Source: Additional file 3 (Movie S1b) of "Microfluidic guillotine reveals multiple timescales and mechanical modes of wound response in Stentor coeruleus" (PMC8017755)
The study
The authors push Stentor coeruleus, a large free-living single-celled ciliate, through a microfluidic "guillotine" that cuts cells lengthwise. They measure how long wounds take to close, film how the cut cells behave, and test chemicals expected to block cilia or contractile fibres. Two flow speeds are used: slow (Regime 1, clean cuts) and fast (Regime 2, cells torn, with extensive membrane ruptures).

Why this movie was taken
It is part of the basic description of cell behaviour after wounding. It shows a cell wounded in Regime 2; no chemical treatment is mentioned in the caption, so it is probably untreated. Brightfield, single panel, no fluorescent marker. For such films, cells were recorded immediately after cutting with a high-speed camera (20 to 100 fps) on an inverted microscope, either in the device's well or in a coverslip well. The printed clock runs from 0.00 to 39.95 s; the exact delay between the cut and 0 s is not stated. Scale bar 200 µm.

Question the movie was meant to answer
What, if anything, changes in the shape of the wounded cell and in the material at its wound over this period?

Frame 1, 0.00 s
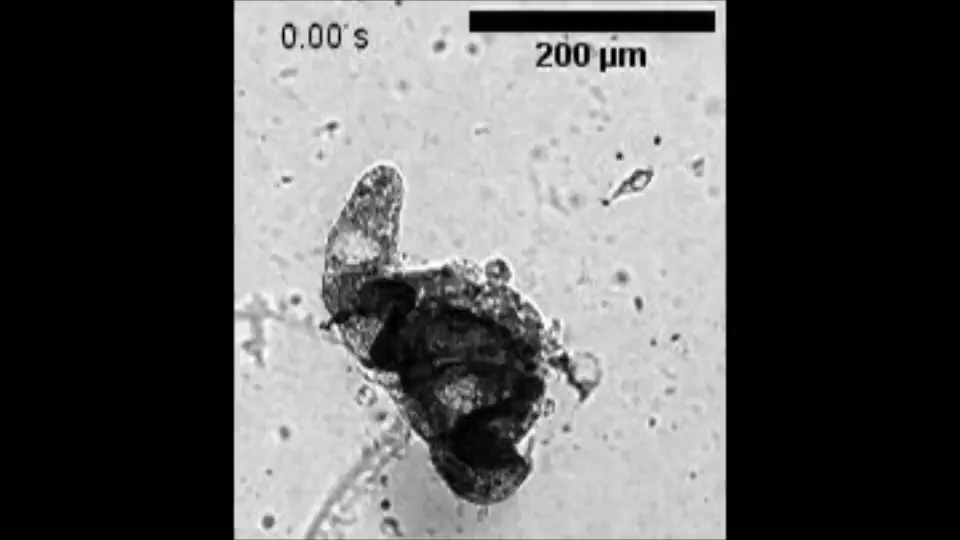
Stentor coeruleus is a single giant cell, normally a trumpet with a ciliated feeding band at the wide end and a holdfast at the other. Its cortex carries rows of cilia alternating with pigment stripes; each row has a microtubule bundle above a contractile myoneme (PMC8511388), which can shorten the cell within milliseconds. In cells generally, calcium entering through a tear triggers vesicle fusion and membrane patching; Stentor must also avoid losing its fluid cytoplasm through very large holes. The film asks whether shape or wound material changes in the first tens of seconds after a tearing cut.

The cell has lost its trumpet form and lies as an irregular, folded body about 290 µm long. A pale lobe, almost 90 µm long and about 40–50 µm wide, projects from one end. It is granular, lacks the pigment stripes of the cortex, and meets darker cortex along a sharp line, so it is probably cytoplasm that has bulged out through the wound, held together by a smooth boundary. The very dark bands in the body are probably pigmented cortex doubled over. Along one flank, more granular material and a round knob bulge outward, and a clump is tethered beside the body by a dark neck and small vesicles, suggesting further spillage. A single frame cannot show whether this material is still flowing, whether a new membrane covers it, or whether cilia are beating.

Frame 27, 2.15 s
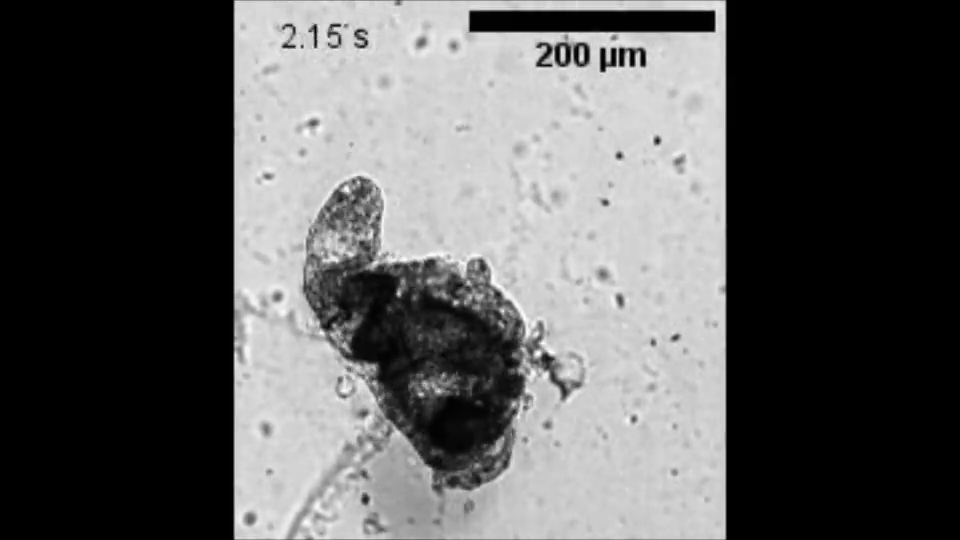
The wounded cell begins to draw its pale lobe back in while its body becomes more compact. The lobe's tip moves about 11 µm toward the body, some 5 µm/s, but the sharp line where pale material meets pigmented cortex stays nearly in place. The lobe therefore shortens from about 89 to 74 µm, broadens and darkens, as a soft bulge of cytoplasm would when it rounds up and starts to re-enter. Because the whole lobe stays bounded and its granules travel with it, this is withdrawal and not loss into the medium.

The opposite end also draws in by roughly 13 µm, and its dark fold gathers into a rounded mass behind a thinner granular rim. The body shortens by about 8%, while its width barely changes. This takes about two seconds, far slower than Stentor's millisecond myoneme twitch. Slow cortical contraction, elastic recoil, or tension in the lobe's own surface could drive it; tilting could foreshorten the body too. The sideways shift is not swimming, because nearby debris moves with the cell.

The tethered clump stays attached and similar in size, and the round knob on the flank alters only slightly. No large new outflow is visible, but that does not show that the membrane has resealed.

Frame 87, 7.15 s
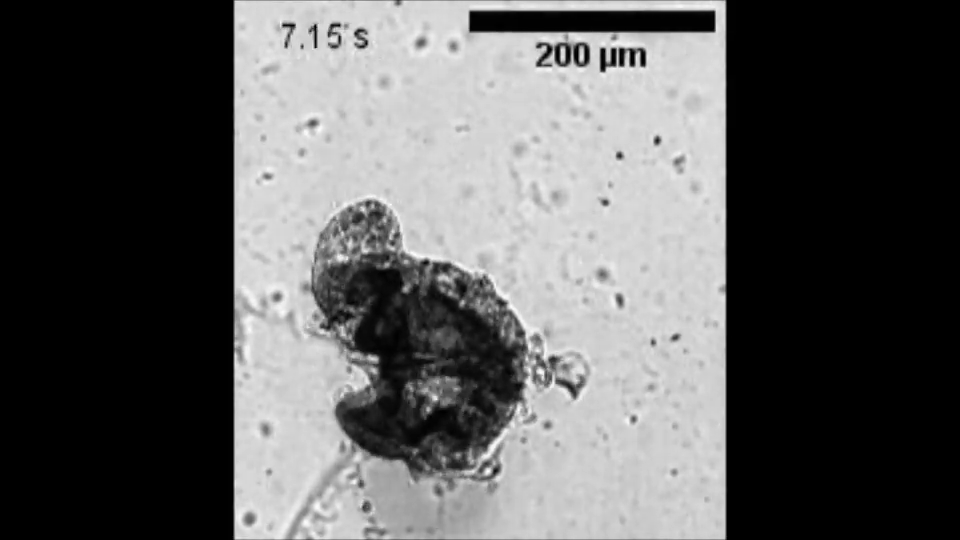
The wounded cell keeps taking in its pale lobe and starts to bend its other end. The lobe's tip moves another 20 µm toward the body, slightly slower than before, and the lobe is now about 55 µm tall and clearly broader. Over the first seconds its outline mostly rounds up with little loss of projected area, so re-entry of cytoplasm cannot yet be separated from rounding and thickening. The round knob on the flank sinks almost flush at the same spot, its dark inclusions still recognizable, which fits cytoplasm being drawn back there too, although a turn out of view is possible.

The end opposite the lobe swings sideways: from about 4 s a smooth-edged, dark lobe pushes out from a once nearly straight flank, advancing about 30 µm and leaving a deep notch. Its density and clean boundary suggest pigmented cortex folding over, not spilled cytoplasm. With surrounding debris stationary, uneven, sustained myoneme contraction, release of bent microtubule-rich cortex, or ciliary torque could drive it, and part may be rolling. Whether the notch brings wound edges together is unclear. As the dark lobe advances, it runs over a small ring-like body that had lain beside this flank since the start.

The outer clump persists at similar size, without obvious new spillage.

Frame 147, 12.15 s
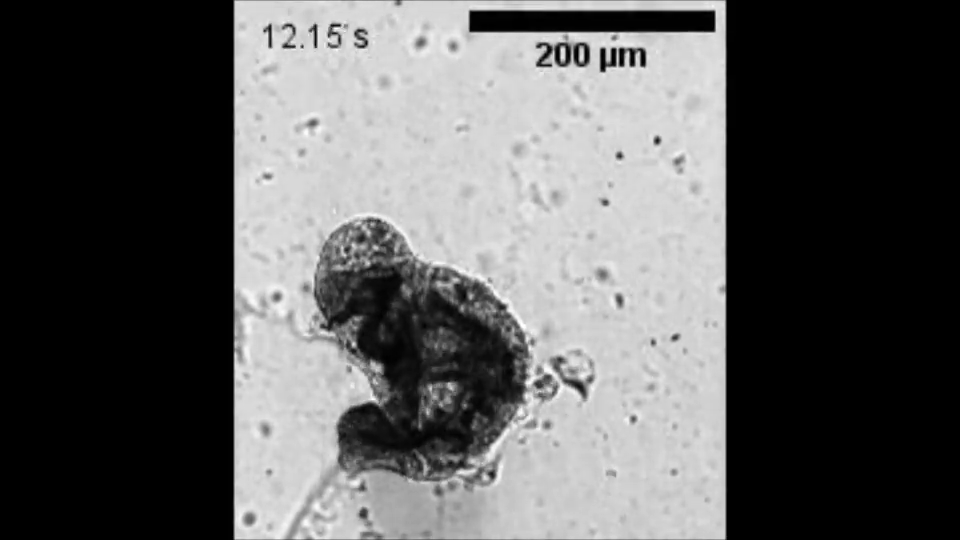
The wounded cell goes on retrieving its pale lobe even as the folding of its other end stops. The lobe's tip moves about 15 µm farther in and becomes a low, round dome about 45 µm tall. Its visible area now shrinks as well as its height, while its border with pigmented cortex hardly moves. That supports real return of cytoplasm into the body, although thickening of the dome may hide some of what remains outside. Cortical tension or tension at the bulge's own surface could pull it in; nothing here reports which.

The dark lobe swings away from the pale lobe until about 9 s, then its tip turns blunt, eases back slightly, and a thinner granular rim appears along its outer side. The notch becomes broader, with paler cytoplasm or thin cortex on its inner side, so this bend is not drawing its two sides together as a closing wound would. The central creases fade and new dark edges appear, so folds are being rearranged, though some rolling is possible.

The small vesicles that bridged flank and outer clump gather into one rounder body, as membrane-bounded cytoplasm would. The dark neck once joining the clump to the cell is no longer distinct, and the clump does not grow. No new spillage is visible, but resealing remains unproven.

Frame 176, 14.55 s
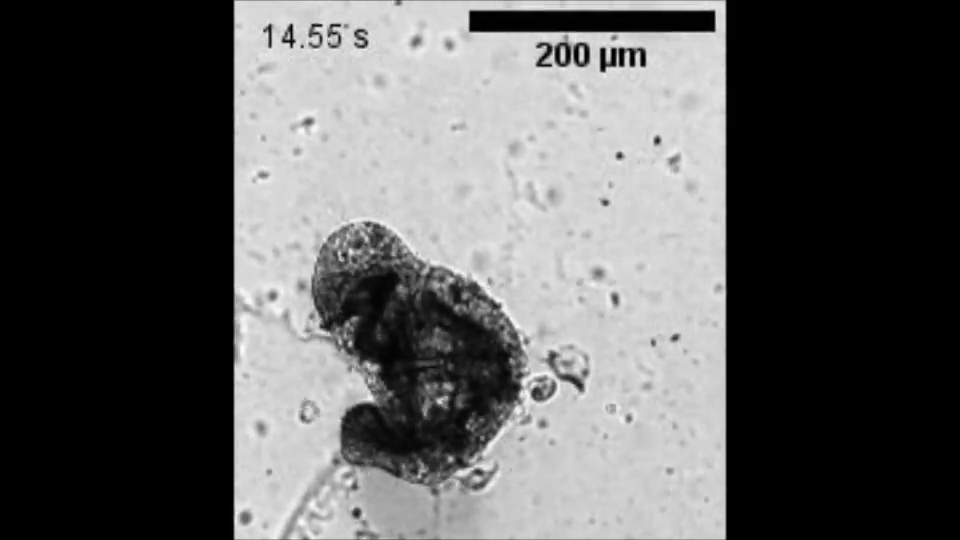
The wounded cell has nearly stopped folding, but the pale dome keeps sinking, by about 6 µm at a little over 2 µm/s. That is roughly half its initial speed, so the pull on the bulge is weakening steadily as the bulge flattens. This looks like slow tension relaxing toward balance, with no sudden myoneme contraction. The rim beside the dark lobe tightens, while the notch changes little. The central transverse lines return and then vary from moment to moment, so their earlier fading need not mean that creases were removed; cortical folds or ciliary structures shifting in and out of focus could look the same.

A ring-like body about 15 µm across reappears at the dark lobe's edge near 13 s and moves about 15 µm away. It is probably the body of the same size that lay beside this flank from the start and was covered by the swinging lobe, so it is unlikely to be freshly shed. It may be a fragment of cytoplasm carried by ciliary flow, or an independent small organism.

A clear gap now separates the outer clump from the flank, with at most a very faint strand, so the clump is probably free or nearly so. The vesicle beside the flank looks rounder and the clump shows no growth. No broad outflow is visible, though resealing remains unproven.

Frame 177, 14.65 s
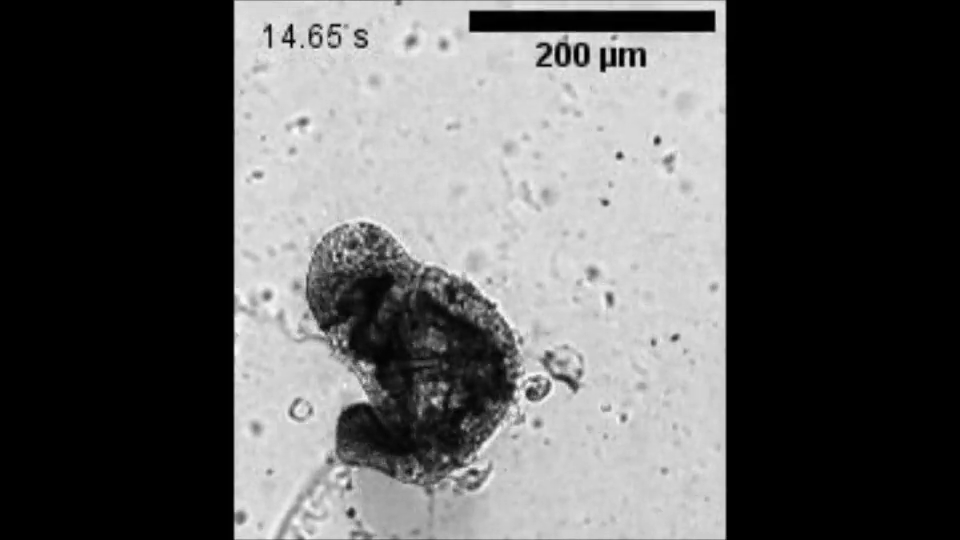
The wounded cell holds its folded shape over this tenth of a second, with the pale lobe, notch and dark lobe unchanged relative to one another. An intact Stentor can shorten to a fraction of its length in about 10 ms, so even this short gap would catch a full twitch; whatever residual tension the cortex carries is not being released suddenly. The cell shifts sideways by about 4 µm, but most nearby debris shifts equally, so it is being displaced with its surroundings rather than swimming.

The small rounded body beyond the notch is the exception: it travels about 3 µm farther than its neighbours, away from the cell, and appears as a clearer ring. That is faster than its earlier average drift. A ciliary current could be pushing a shed vesicle, or it may be a small swimmer; its ring-like look may only reflect focus. The flank vesicle and outer clump keep their places, with no new spillage.

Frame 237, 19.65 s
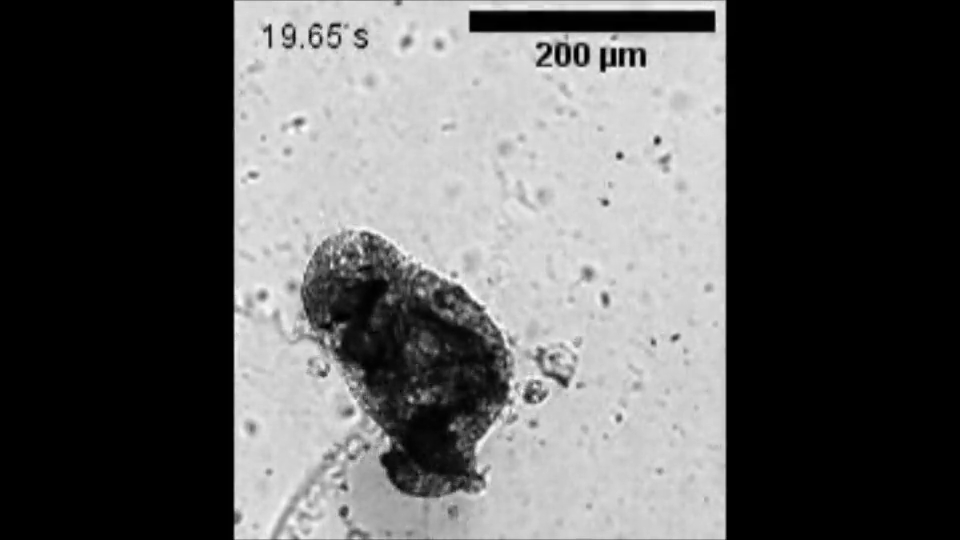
The wounded cell starts bending its dark end again while the pale dome goes on sinking, so the two movements are independent. The dome's tip retracts another 8 µm at under 2 µm/s, in the same smooth, slowing course as before. Meanwhile the dark lobe swings slowly back at first, then quickly between about 16 and 18 s. Its edge moves some 35–45 µm inward, the deep notch flattens, and the lobe becomes a cap in line with the body. A waist then develops, indented on both sides by the end, and the dark mass behind it suggests cortex bunched and doubled over.

Because the mid-body pattern barely moves, this is local bending or twisting rather than rolling of the whole cell. Uneven myoneme tension and ciliary torque could both drive it. Twisting one end against a steadier body might narrow or eventually detach it, but no separation is visible.

The small ring-like body reverses, drifting back beside the flank, as a ciliary eddy or a swimmer could explain. The outer clump persists without obvious new spillage, while the vesicle by the cap now abuts its edge.

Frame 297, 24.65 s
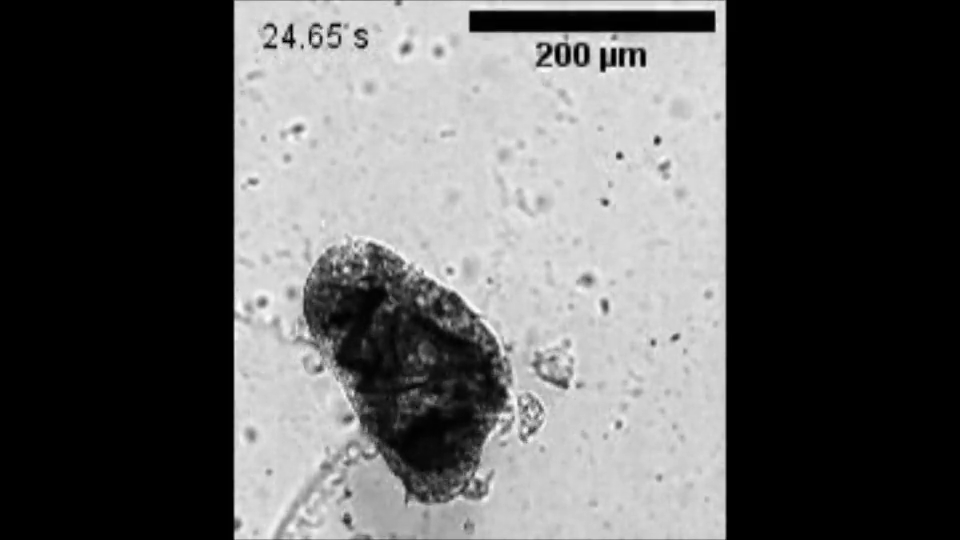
The wounded cell finishes absorbing most of its pale dome into a smooth outline: the tip sinks another 6–7 µm and the shoulder that set it off from the flank disappears. A pale, granular patch about 30 µm deep remains under the margin, so retrieval is far advanced but not complete, and whether cortex has closed over it cannot be seen.

The cell also undoes its waist, so the end beside the cap is not being pinched off; the indentation was a temporary fold. Mostly between about 20.5 and 23 s, the cap's overhanging corner draws in and the end blends into a smooth taper. Its dark edge becomes paler and granular, suggesting that doubled cortex is unfolding or sliding over the dark mass behind it. Relaxing myonemes or elastic microtubule ribbons could do this over seconds, though twisting of that end is possible. Overall length hardly changes, and the cell's small displacement is shared with loose debris.

The vesicle by the outer flank changes from round to an elongated, granular body and slides toward the cap. It may be a soft cytoplasmic fragment sheared by ciliary flow, or it may have turned side-on. The outer clump stays separated by a clear gap and does not grow. The ring-like body wavers beside the opposite flank, as in a ciliary eddy. No fresh outflow is visible.

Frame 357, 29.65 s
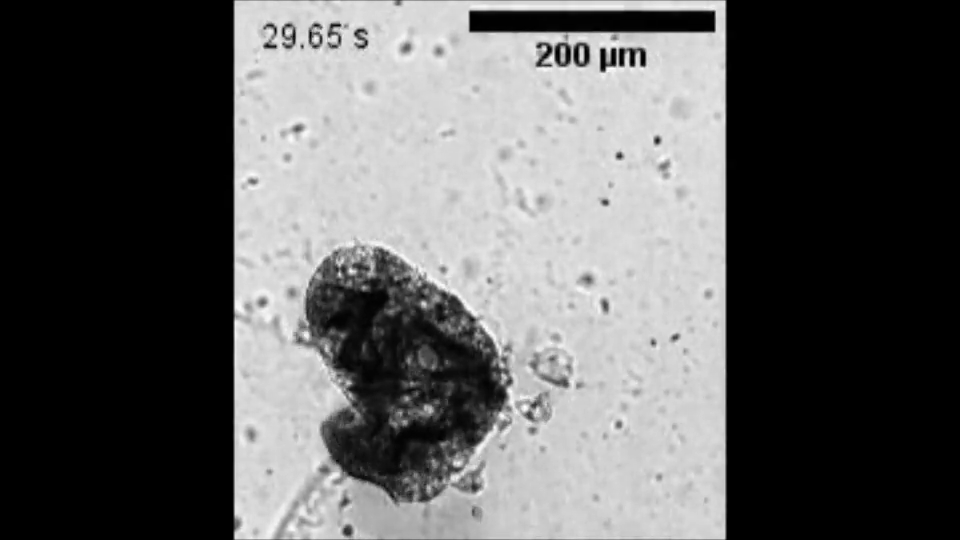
The wounded cell folds its dark, cortex-covered end out again on the flank that bulged at about 4 s, so this end bends back and forth instead of simply relaxing. The flank is nearly straight at 25.5 s; a smooth, dark lobe then emerges, mostly between about 26 and 28 s, reaching roughly 30 µm outward and hooking over a new notch. As it emerges, the dark mass behind it shifts that way and leaves paler, granular cytoplasm on the other side, as if pigmented cortex were sliding or twisting around the end. A pale, round inclusion in mid-body, probably a vacuole, holds its place, which argues against whole-cell rolling.

Purely elastic recoil would not readily reverse and repeat, so active force is likely, from uneven myoneme tension or ciliary torque. At the other end the remains of the pale lobe sink only about 5 µm more, so retrieval continues at about 1 µm/s whether or not the dark end moves.

The fragment beside the outer flank shortens from about 40 to 25 µm, by rounding up or turning end-on. The outer clump does not grow, and no broad outflow appears; wound closure cannot be judged.

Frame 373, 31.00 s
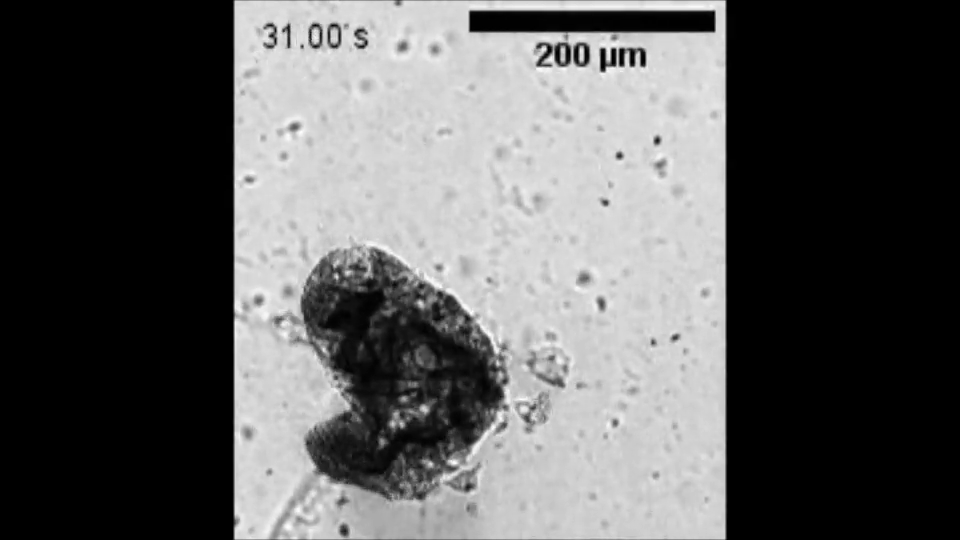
The wounded cell keeps pushing its dark end outward, so the fold that began near 26 s is still being driven, though more slowly. The dark lobe advances steadily, about 9 µm relative to the mid-body vacuole, and its hooked tip opens into a blunt cone. The notch widens as a result, so the second bend is not bringing its two sides together either. Fine parallel lines on the lobe by the end are probably pigment stripes and ciliary rows, which would make this end intact cortex being turned outward, unlike the unstriped bulge at the opposite end. The vacuole and pale lobe keep their places, so motion remains local; uneven myoneme shortening or ciliary torque both fit.

A cluster of small vesicles beside the flank near the pale lobe moves about 10 µm outward and resolves into a rounded body. It may be the ring-like body, which had drifted up against this flank, or another cytoplasmic fragment; ciliary flow is a likely push. The other fragments move only with the shared drift, with no new spillage visible.

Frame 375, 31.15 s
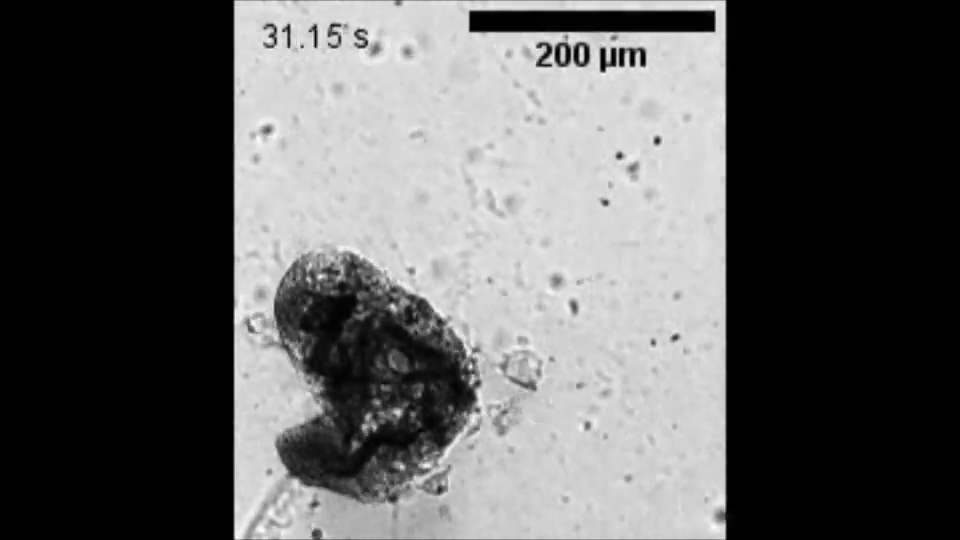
The wounded cell holds its folded posture, with only a slight continuation of the slow outward bend. The large sideways displacement, about 22 µm, is not swimming, because the loose debris around the cell shifts almost identically as the field moves. Once that shift is removed, the mid-body vacuole, pale lobe and notch keep their arrangement, while the dark lobe's tip advances perhaps 2–3 µm. No sudden shortening occurs, so the myonemes do not fire a full twitch even as the surroundings move abruptly.

The fine parallel lines on the dark lobe persist, strengthening the reading of organized cortex with pigment stripes and ciliary rows.

The small body beside the opposite flank changes from an elongated cluster to a clearer ring, and one fragment by the outer flank becomes fainter. Both could be turning in ciliary flow or shifting focus, so neither shows new leakage or dissolution. Resealing still cannot be judged.

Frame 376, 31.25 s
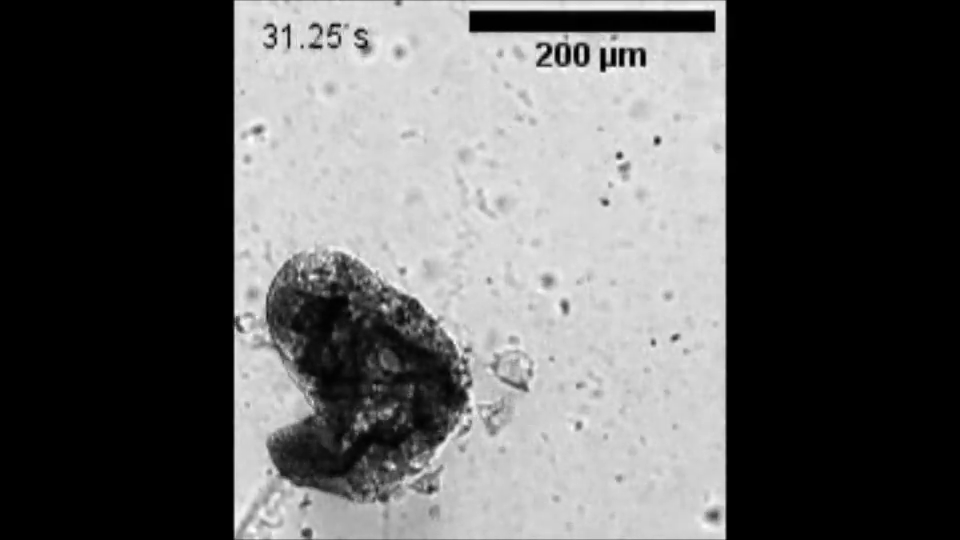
The wounded cell holds its fold over this tenth of a second. Its dark lobe, notch, pale lobe and mid-body vacuole keep their arrangement once a shared displacement of about 7 µm is removed. Loose debris makes the same shift while a few specks, probably on the optics, stay fixed, so the stage is moving the sample and the cell is not swimming. The dark lobe gains no measurable ground, so the bend is either pausing or too slow to resolve here. The myonemes again give no twitch during the movement; whether they could still fire one after this damage is unknown.

The fragment that looked fainter beside the outer flank is distinct again, with an angular outline. Its fading was therefore probably turning or a focus change, not dissolution. The other fragments move essentially with the field, and no new cytoplasm appears at the margin, which still does not show that the wound has sealed.

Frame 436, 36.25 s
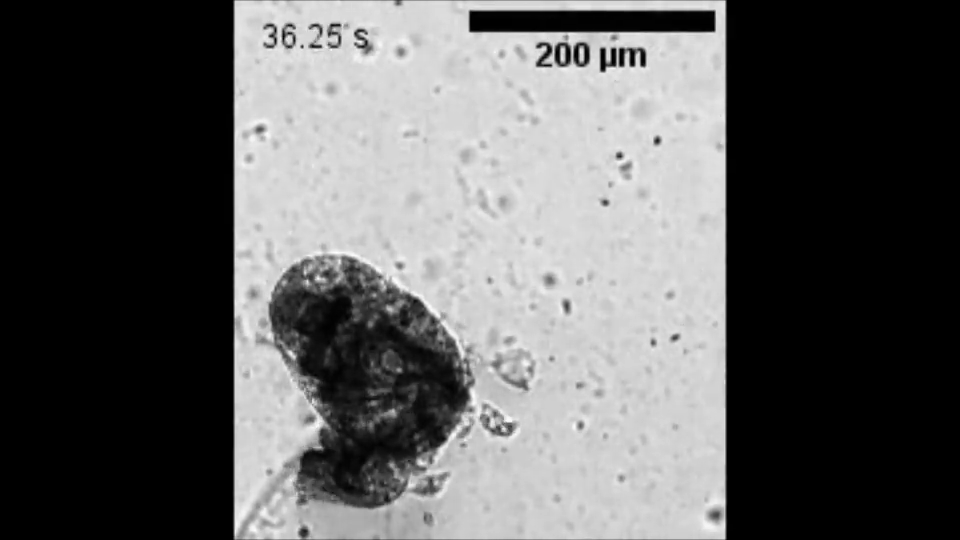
The wounded cell swings its dark end back in, reversing the second outward bend as it did the first. The fold reaches its outermost point just after 31.5 s; the dark lobe then retracts about 20 µm toward the body axis, slowly at first and faster after about 34.5 s, and folds into a crumpled cap. Its indented junction with the body, now notched on both flanks, recalls the waist seen near 19 s. That waist later opened, so this need not be pinching off.

The mid-body vacuole holds its place, so local twisting or bending is more likely than whole-cell rolling. Two similar out-and-back swings, each over several seconds, favour active drive by alternating myoneme tension or ciliary torque. The comb-like stripes on the lobe turn out of view as a paler layer slides along its outer side, fitting organized cortex folding over. At the opposite end the last of the pale lobe sinks only 3–4 µm, so its retrieval is nearly at rest.

The angular fragment becomes a compact, granular body, and the one near the cap elongates, perhaps turning in ciliary flow. The outer clump persists without clear new outflow; resealing remains unproven.

